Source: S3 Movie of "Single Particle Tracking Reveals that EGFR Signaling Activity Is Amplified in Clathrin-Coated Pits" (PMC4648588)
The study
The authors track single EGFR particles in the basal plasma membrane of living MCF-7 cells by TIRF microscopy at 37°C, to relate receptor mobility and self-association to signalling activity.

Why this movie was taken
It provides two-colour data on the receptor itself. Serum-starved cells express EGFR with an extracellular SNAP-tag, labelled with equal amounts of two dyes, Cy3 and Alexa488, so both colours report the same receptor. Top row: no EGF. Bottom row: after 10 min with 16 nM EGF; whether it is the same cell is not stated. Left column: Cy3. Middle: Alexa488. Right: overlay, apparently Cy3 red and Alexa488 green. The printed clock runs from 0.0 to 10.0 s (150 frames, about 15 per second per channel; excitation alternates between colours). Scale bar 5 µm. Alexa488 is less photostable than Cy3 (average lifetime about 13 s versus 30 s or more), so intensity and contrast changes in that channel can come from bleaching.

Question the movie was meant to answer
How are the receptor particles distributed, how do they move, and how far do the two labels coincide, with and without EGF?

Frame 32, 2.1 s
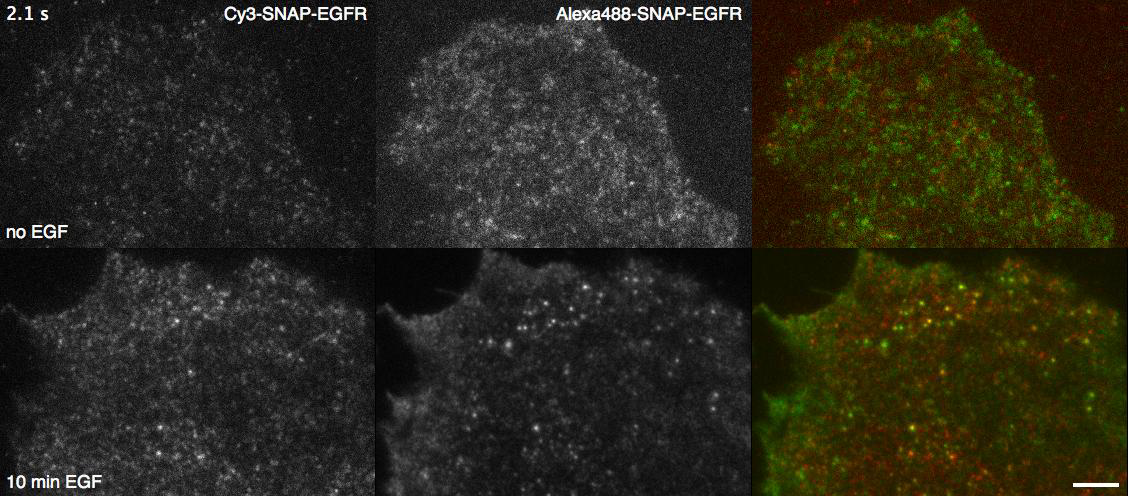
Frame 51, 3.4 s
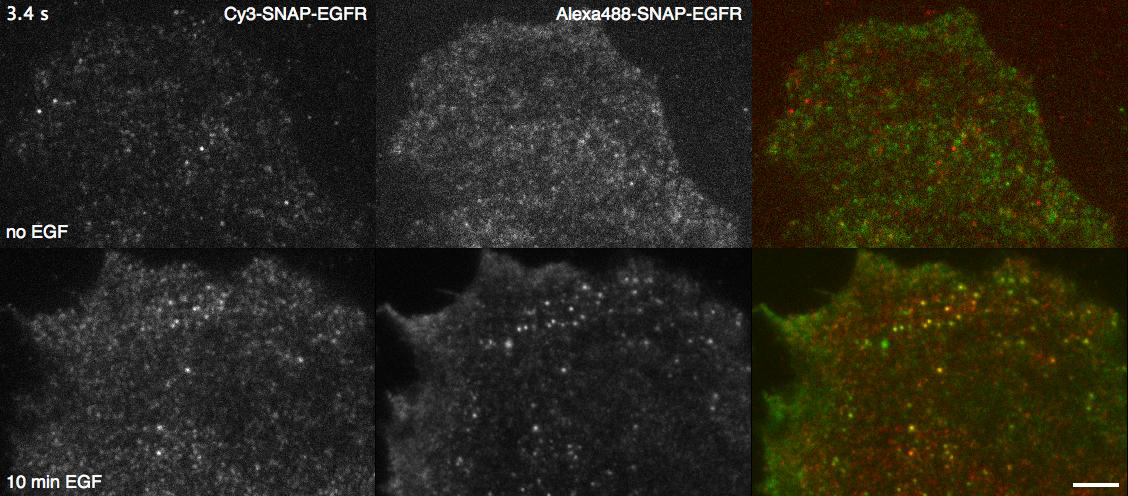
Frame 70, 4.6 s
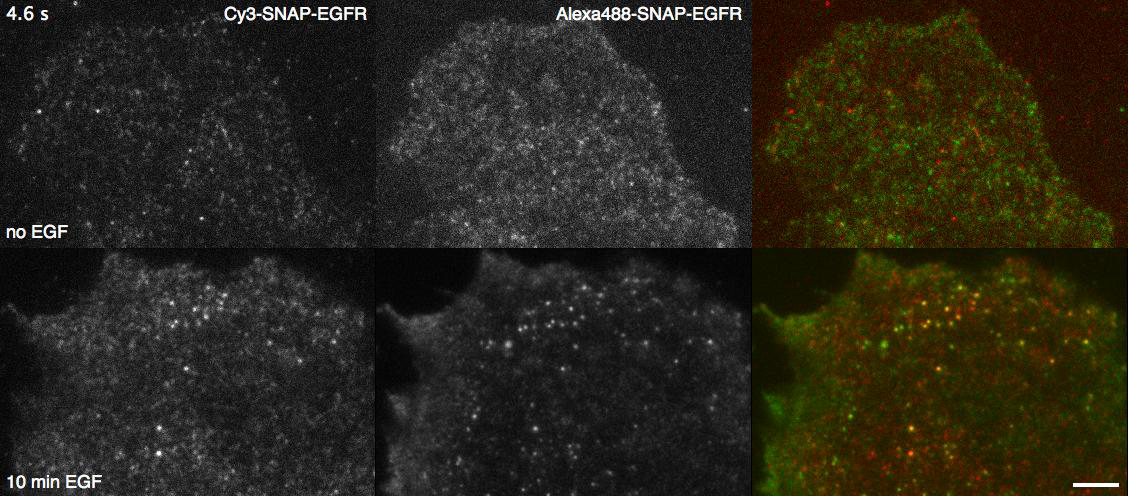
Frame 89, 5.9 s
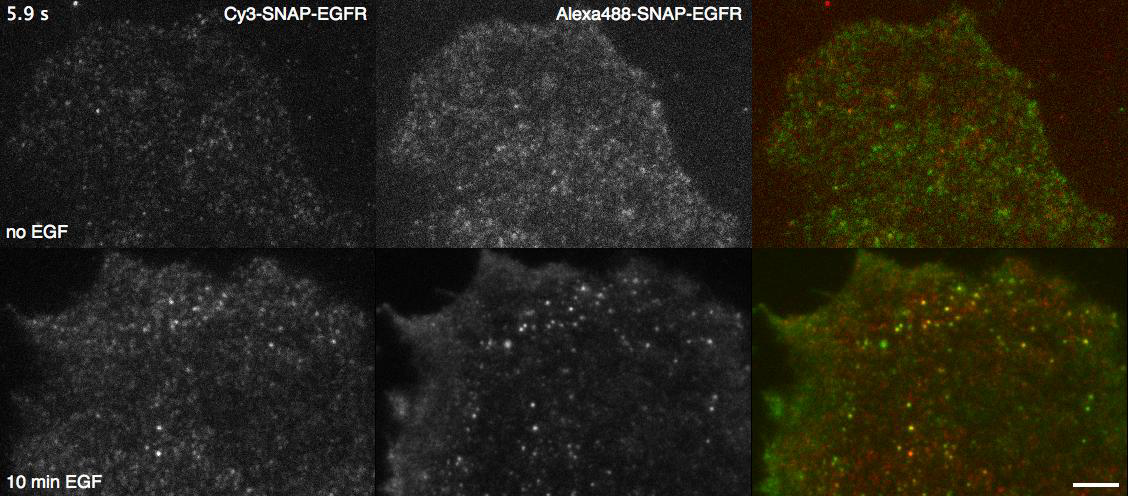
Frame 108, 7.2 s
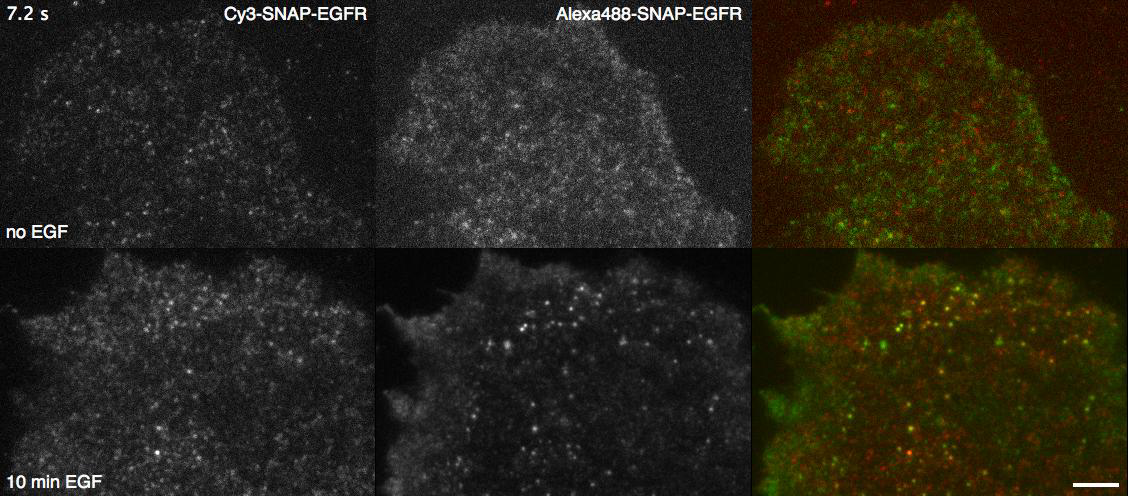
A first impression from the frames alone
A two-label EGFR assembly dims and brightens repeatedly, with Cy3 and Alexa488 changing in step. Notes: both labels rise from about 1.5 to 3.4 s, fall from 4.7 to 5.9 s, return at about 6.5-7.1 s on the same path and fade again by 8.4 s, with about half a micrometre of movement. Knowledge: independent blinking or bleaching of two dyes on different receptors would not change both together. Inference: the assembly may bob in the evanescent field (a vesicle visiting the membrane, or a pit on a flexing membrane), or lose and regain receptors as a whole. Local membrane lifting would also dim dim neighbours. That it is one object across the gap is probable, not proven.

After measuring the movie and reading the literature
Receptor cluster dims and brightens in both colours
In one EGF-treated cell, one cluster of EGF receptors repeatedly dims and brightens in both of its dye colours together, most simply because the whole cluster shifts slightly towards and away from the glass, though this cause was not directly tested and such behaviour of receptor-carrying pits or vesicles is already known.

What could not be tested comes first. Depth was not measured, no clathrin or endosome marker sits on this particle, and the ratio of the two colours' changes is too imprecise to tell vertical motion from receptors leaving and returning together. The cause below is therefore inferred.

What is seen is sound. One cluster of EGF receptors bearing both dyes, in the sparse central area of one stimulated cell, dims and brightens repeatedly with its two colours in step. Above local background, Cy3 runs 89, 82, 51, 85, 45, 54 over successive phases and Alexa488 runs 53, 66, 31, 46, 27, 40. The detrended correlation is 0.81, with p=0.0002 against phase-randomised traces. The first reader's 'gap' is not a gap: Cy3 stays visible.

Independent blinking or bleaching does not predict this. Field-wide flicker fails because other particles share almost no common mode, and a fixed illumination pattern fails because the particle is bright and dim at the same position. The Cy3 spot stays compact, and the lost light does not reappear within about 0.9 µm. The simplest account, about 70% likely, is that the whole assembly moves some tens of nanometres in the evanescent field. Some measurements are awkward for that. Local background correlates weakly with the particle, an Alexa-only neighbour correlates too, and other Alexa spots contaminate the Alexa trace, so membrane flexing and receptor exchange remain open. Pit and vesicle cannot be separated.

The behaviour is not unique, but my first counts were too generous. After a check for tracker slips, 8 of 70 particles here remain (4 convincing by eye, target included), 17 of 101 in the receptor/EGF movie and 4 of 131 with the phosphotyrosine probe. The clathrin movie gave 0 of 111, which goes against a pit bobbing together with its coat. Without EGF the count is 0 of 80; at matched brightness it is 5 of 61 (4 after the slip check) against 0 of 66. With one cell per condition, this does not establish dependence on EGF.

The source's two-label figures, Fig 4 and S8 Fig, show pooled colocalisation and intensity, and the parts read contain no single-particle intensity trace. The nearest paper opened, PMC4595625, already reported EGFR puncta changing height by up to 80 nm after EGF, including possible vesicles approaching the membrane. What remains new is one assembly cycling several times within ten seconds, with its height unmeasured.

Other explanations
1. Local membrane flexing carrying a pit (about 20%, itself axial motion and included in the 70%). For: annulus r 0.57/0.68 and the correlated Alexa neighbour (r=0.72). Against: annulus modulation 4-8% v 24-33%; another neighbour runs opposite; background correlation among S3 and S4 hits has both signs (-0.7 to +0.76).
2. Reversible gain and loss of receptors, or particles merging and separating (about 20%). For: Alexa neighbours within 0.5-1 µm overlap it at times; the colour slope does not exclude it. Against: Cy3 stays one spot, both colours return together, and integrated light is lost out to 0.9 µm. Fast escape beyond 0.9 µm is not excluded.
3. Independent blinking or bleaching (<2%): does not predict r=0.8 with repeated recovery.
4. Focus, laser flicker or display scaling (<3%): mean pairwise correlation among other particles 0.02-0.03 (a census containing some tracker slips).
5. Moving interference fringes (<3%): two lasers on separate fibres would have to agree.
6. Bleed-through (<3%): the Alexa-only neighbour shows no matching Cy3, and the colour ratio varies between particles.
7. Tracker slip: real for some counted particles (1 of 9 in S3, 7 of 24 in S4), not for the target, which changes gradually and is seen by eye.

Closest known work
PMC4595625 (opened in passages) is nearest: two-wavelength TIRF of EGFR tagged with EGFP and iRFP in COS-7 cells after 2 nM EGF; 60 puncta from 3 cells. Puncta reach 80 nm height and leave the evanescent field; a heterogeneous third group varies in height and intensity, including intensity rising as height falls, 'possibly an EGFR containing vesicle trafficking towards the plasma membrane'. Same: EGF-stimulated EGFR puncta, two colours, axial motion altering intensity. Different: there both dyes sit on one receptor and height is calibrated. Left as new: only that one assembly with dyes on different receptors cycles several times within 10 s; height is not measured here.
PMC9035719 (opened in passages): 3D tracking of endocytic cargos with axial motion; EGFR-quantum-dot vesicles included.
PMC2731173 (coated pits and plaques) and PMC7889693 (EGFR endosome movement): search openings only, not opened.

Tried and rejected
The first census gave abrupt joint steps; montages showed the particle at (333,93) never dims, so those counts were discarded. A 40% census missed the target and could not count as a negative; repeated at 30% with the target recovered. That census was itself too generous: a slip check removed 1 of 9 S3, 7 of 24 S4 and 2 of 6 S1 hits, and by eye I also reject S3 hits (272,31), which does not clearly return, and (198,99), an Alexa spot appearing, and call (186,75) and (336,160) weak. The slip check was not run on shuffled pairs. The colour-slope test was inconclusive. The static illumination pattern was rejected. A check returned nothing; checks failed.

